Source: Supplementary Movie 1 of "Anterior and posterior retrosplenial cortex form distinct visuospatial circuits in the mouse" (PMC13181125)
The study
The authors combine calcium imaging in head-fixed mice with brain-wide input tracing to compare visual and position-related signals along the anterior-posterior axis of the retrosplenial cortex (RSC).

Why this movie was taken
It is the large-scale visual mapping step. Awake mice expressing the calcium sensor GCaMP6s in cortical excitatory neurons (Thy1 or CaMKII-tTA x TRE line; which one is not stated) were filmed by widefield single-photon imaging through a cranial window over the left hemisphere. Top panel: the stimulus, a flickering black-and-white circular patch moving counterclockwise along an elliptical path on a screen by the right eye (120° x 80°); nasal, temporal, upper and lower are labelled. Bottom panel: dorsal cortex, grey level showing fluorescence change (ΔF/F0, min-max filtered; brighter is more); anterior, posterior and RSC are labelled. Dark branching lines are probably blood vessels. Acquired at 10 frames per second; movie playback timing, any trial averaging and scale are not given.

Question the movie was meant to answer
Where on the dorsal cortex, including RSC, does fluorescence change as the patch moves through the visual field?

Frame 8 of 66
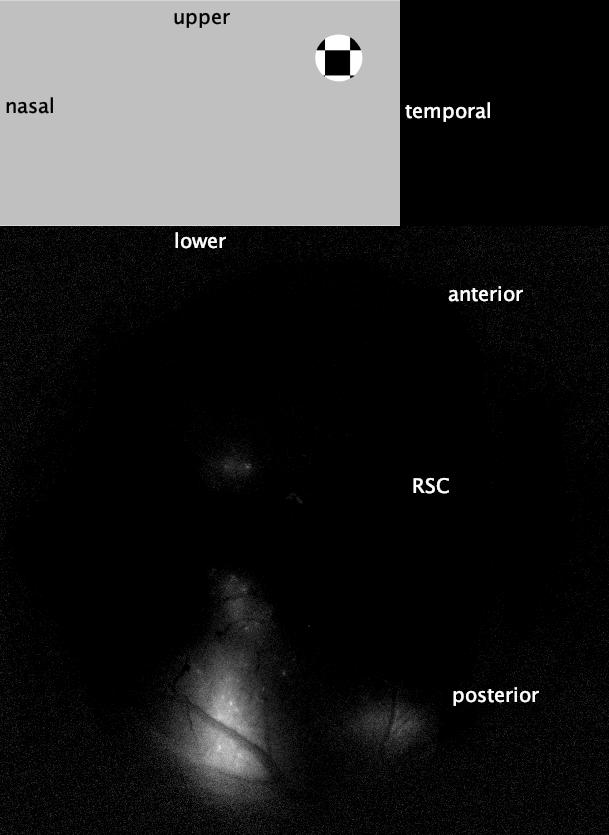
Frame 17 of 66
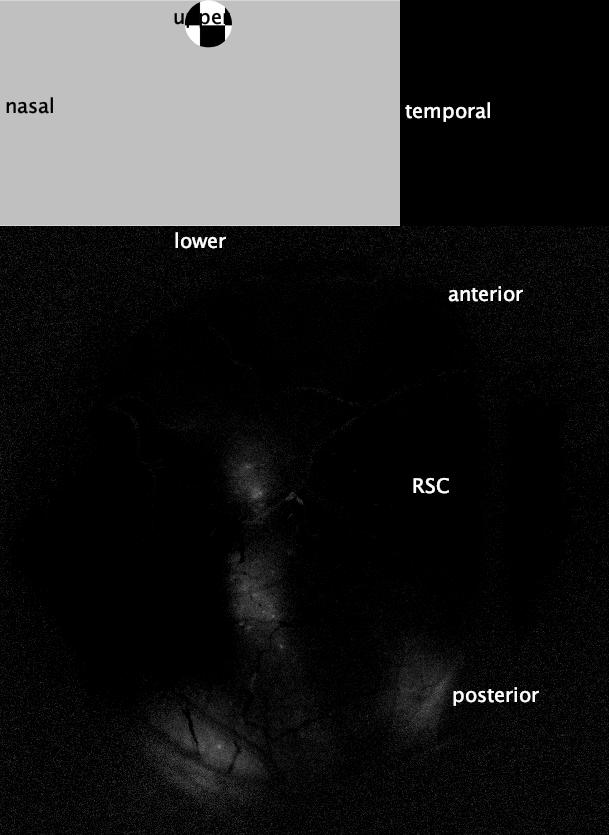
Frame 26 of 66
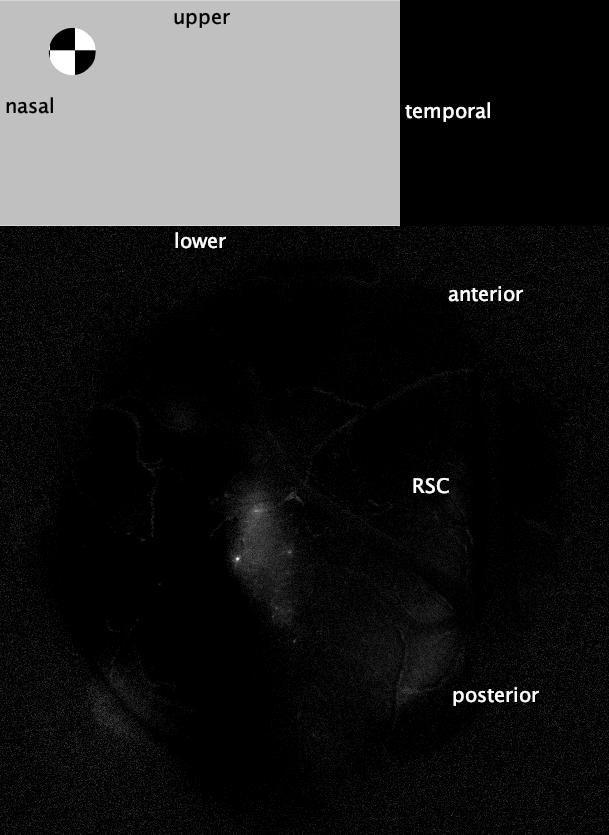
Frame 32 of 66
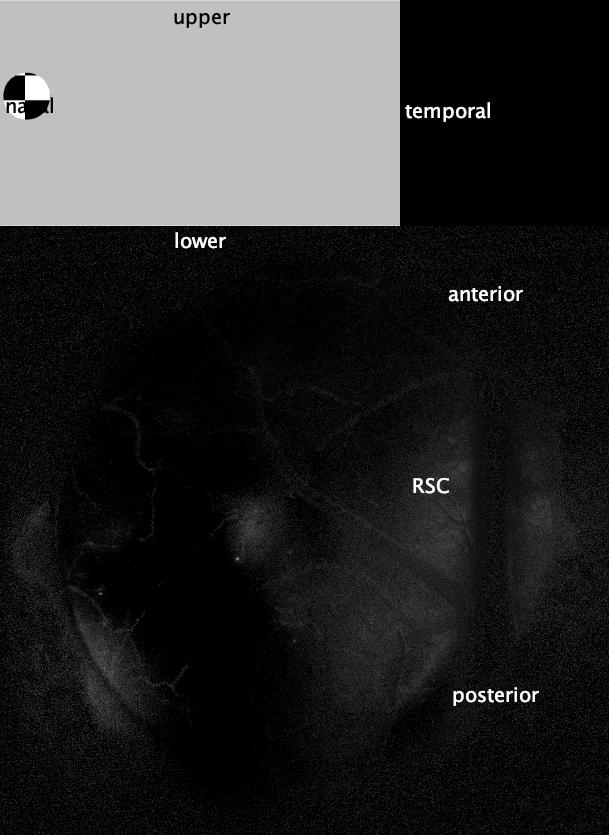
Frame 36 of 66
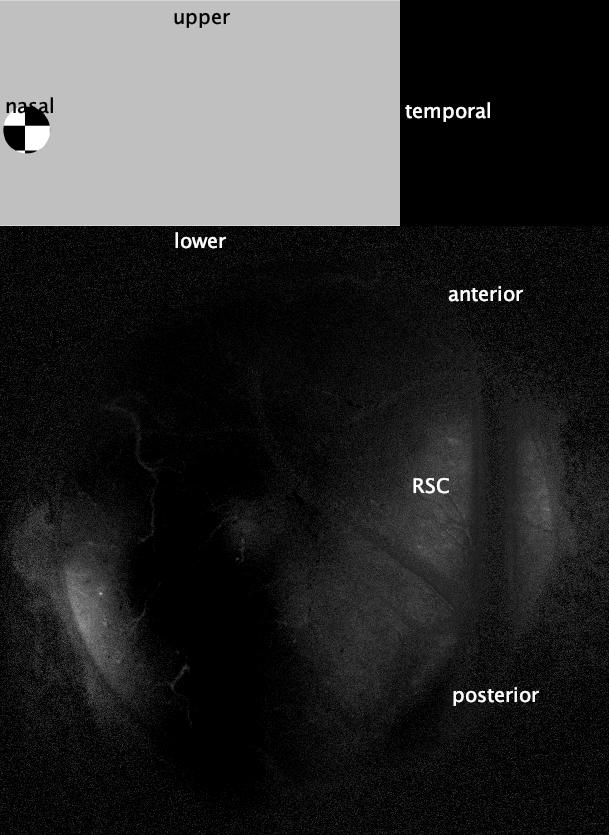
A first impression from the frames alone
Activity sweeps along RSC from posterior-lateral to midline to anterior as the patch goes from upper temporal to nasal. Seen: the posteromedial domain lights up for upper temporal positions and moves toward the midline. A streak then extends anteriorly, and cortex at and anterior to the RSC label brightens only when the patch is nasal (about 28-43). By frame 36 the posterior streak fades while the anterior part holds. Known: caudal RSC in other mice maps nasal space near the midline. Inference: the anterior extension may be a change in preferred position along the anterior-posterior axis, a coarser nasal-biased code in more anterior RSC, or a slow travelling wave. One sweep direction ties position to elapsed time, so these cannot be separated here.

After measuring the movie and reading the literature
Retrosplenial activity sweeps forward as patch moves
In the one mouse filmed, as a flickering patch circles from the upper outer visual field toward the nose, activity at the back inner edge of cortex moves forward along the midline, which fits the coarse visual map the authors already report and plot.

The decisive tests, reversed and randomised patch positions, cannot be run: the movie has one direction, and the paper used only counterclockwise rotation. What follows is seen in one mouse; its cause is inferred.

The sweep itself is real. With the patch in the upper temporal field, a small domain at the posteromedial edge of left cortex lights up, peaking near frames 10-14. It moves toward the midline and forward as the patch crosses the upper field. When the patch is most nasal (frames 33-35), cortex around the RSC label fills, peaking at frame 36 as the posterior domain fades. Raw activity time runs from back to front in 3 of 3 left strips over 17-31 frames, against 0.5 frame in the venous sinus and 2.7 in frontal cortex.

Several measurements limit it. Most of RSC lights nearly together, with raw peaks only about 3 frames apart. Cortex anterior to the label is not specifically nasal: it peaks again near frame 49 and follows the sinus (r 0.97), so scattered, global or haemodynamic signal probably contributes. My sinus subtraction cannot prove order, since it also orders a flat off-tissue control, in the opposite direction; rank order in that control is strong even without subtraction. Right-hemisphere RSC also lights, at most about 2 frames later.

The best explanation is a coarse gradient of preferred position (about 75%). Independent support comes from pseudorandom positions in caudal RSC neurons, though that study found visual responses limited to caudal RSC, and from multi-direction widefield maps reaching retrosplenial cortex. In the source's Supp Fig 5, I see the posterior-to-anterior colour change clearly in 5 of 8 mice; mice 3 and 7 are weak, as the authors say, and mouse 8 runs mainly lateral-to-medial. Mouse 2 is probably the filmed mouse by its vessels, so at most 4 of 7 others repeat it clearly.

The paper reports this gradient, cites this movie for it, and describes the same posterolateral-to-anteromedial axis in the review file. The main finding is therefore not new. One small point is left: in mouse 2 the upper-temporal starting patch lies at or behind the drawn RSC border, so it may belong to a neighbouring field. That is untested; colours behind the border in other mice are noisy. Reversed and randomised patches, unfiltered corrected data and histology would settle it.

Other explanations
1. Shared scattered, global or haemodynamic signal: about 60% likely to contribute, about 10% to explain most of the anterior part. For: sinus and frontal cortex rise at the same times; r 0.97 anteriorly; single 470 nm excitation; vessels reverse contrast. Against: the posterior patch correlates -0.28 with the sinus and raw peaks differ by over 20 frames. Test (haemodynamic correction) cannot be run.
2. Travelling wave independent of position: about 5%. For: one direction only. Against: about 1.7 mm in about 2 s (scale inferred from a check, nominal 10 frames/s; playback timing not given), slow for a cortical wave (established knowledge).
3. Broader anterior tuning without a shift: about 30% as contributor. Half-maximum 8-14 frames at y450-475 and 350-400, 19-25 anteriorly in raw data; filter and clipping prevent a test.
4. The upper-temporal start lies outside dorsal RSC (prostriata, postsubiculum, exposed midbrain): about 30%. For: in mouse 2 it sits at or behind the fitted RSC border. Against: border is an atlas fit, no histology; no measured registration of movie to border; similar colours behind the border in other mice are noisy and low in amplitude, and sinus pixels in mice 4 and 5 share them.
5. Eye movement or running locked to the patch: about 5-10%, not testable.

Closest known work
Nearest: PMC13181125 (source, opened in passages): same movie, same axis; nothing in the main finding is left as new.
PMC5218535 (Zhuang 2017, opened in passages): widefield GCaMP6 retinotopy in awake mice extends into retrosplenial cortex; patches with upper field posterior, lower field anterior. Differs: bars in several directions, field-sign patches rather than a sweep along the midline.
PMC7438634 (Powell 2020, opened in passages): two-photon, caudal RSC, pseudorandom positions, medial = nasal and lateral = temporal (r 0.85, 5 mice). Differs: azimuth only at cellular scale; responsive area limited to caudal RSC, which speaks against a strong anterior extension.
PMC7728849, PMC8594778 (prostriata): abstracts only, leads for the upper-temporal start.
Left over, untested: where the upper-temporal start lies.

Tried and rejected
Repeated or spliced frames: none. Display-wide brightening as sole cause: rejected for the posterior part by raw peaks and spans; accepted as part of the far-anterior signal. Sinus subtraction as proof of order: withdrawn, because it also orders a flat control. Constant-speed sweep: rejected, peaks jump from 9-21 posteriorly to 33-37 over most of RSC. First-harmonic phase alone: unreliable posteriorly. Search for source figure files in the sandbox, to register movie to atlas outline: none there, so comparison is by eye.

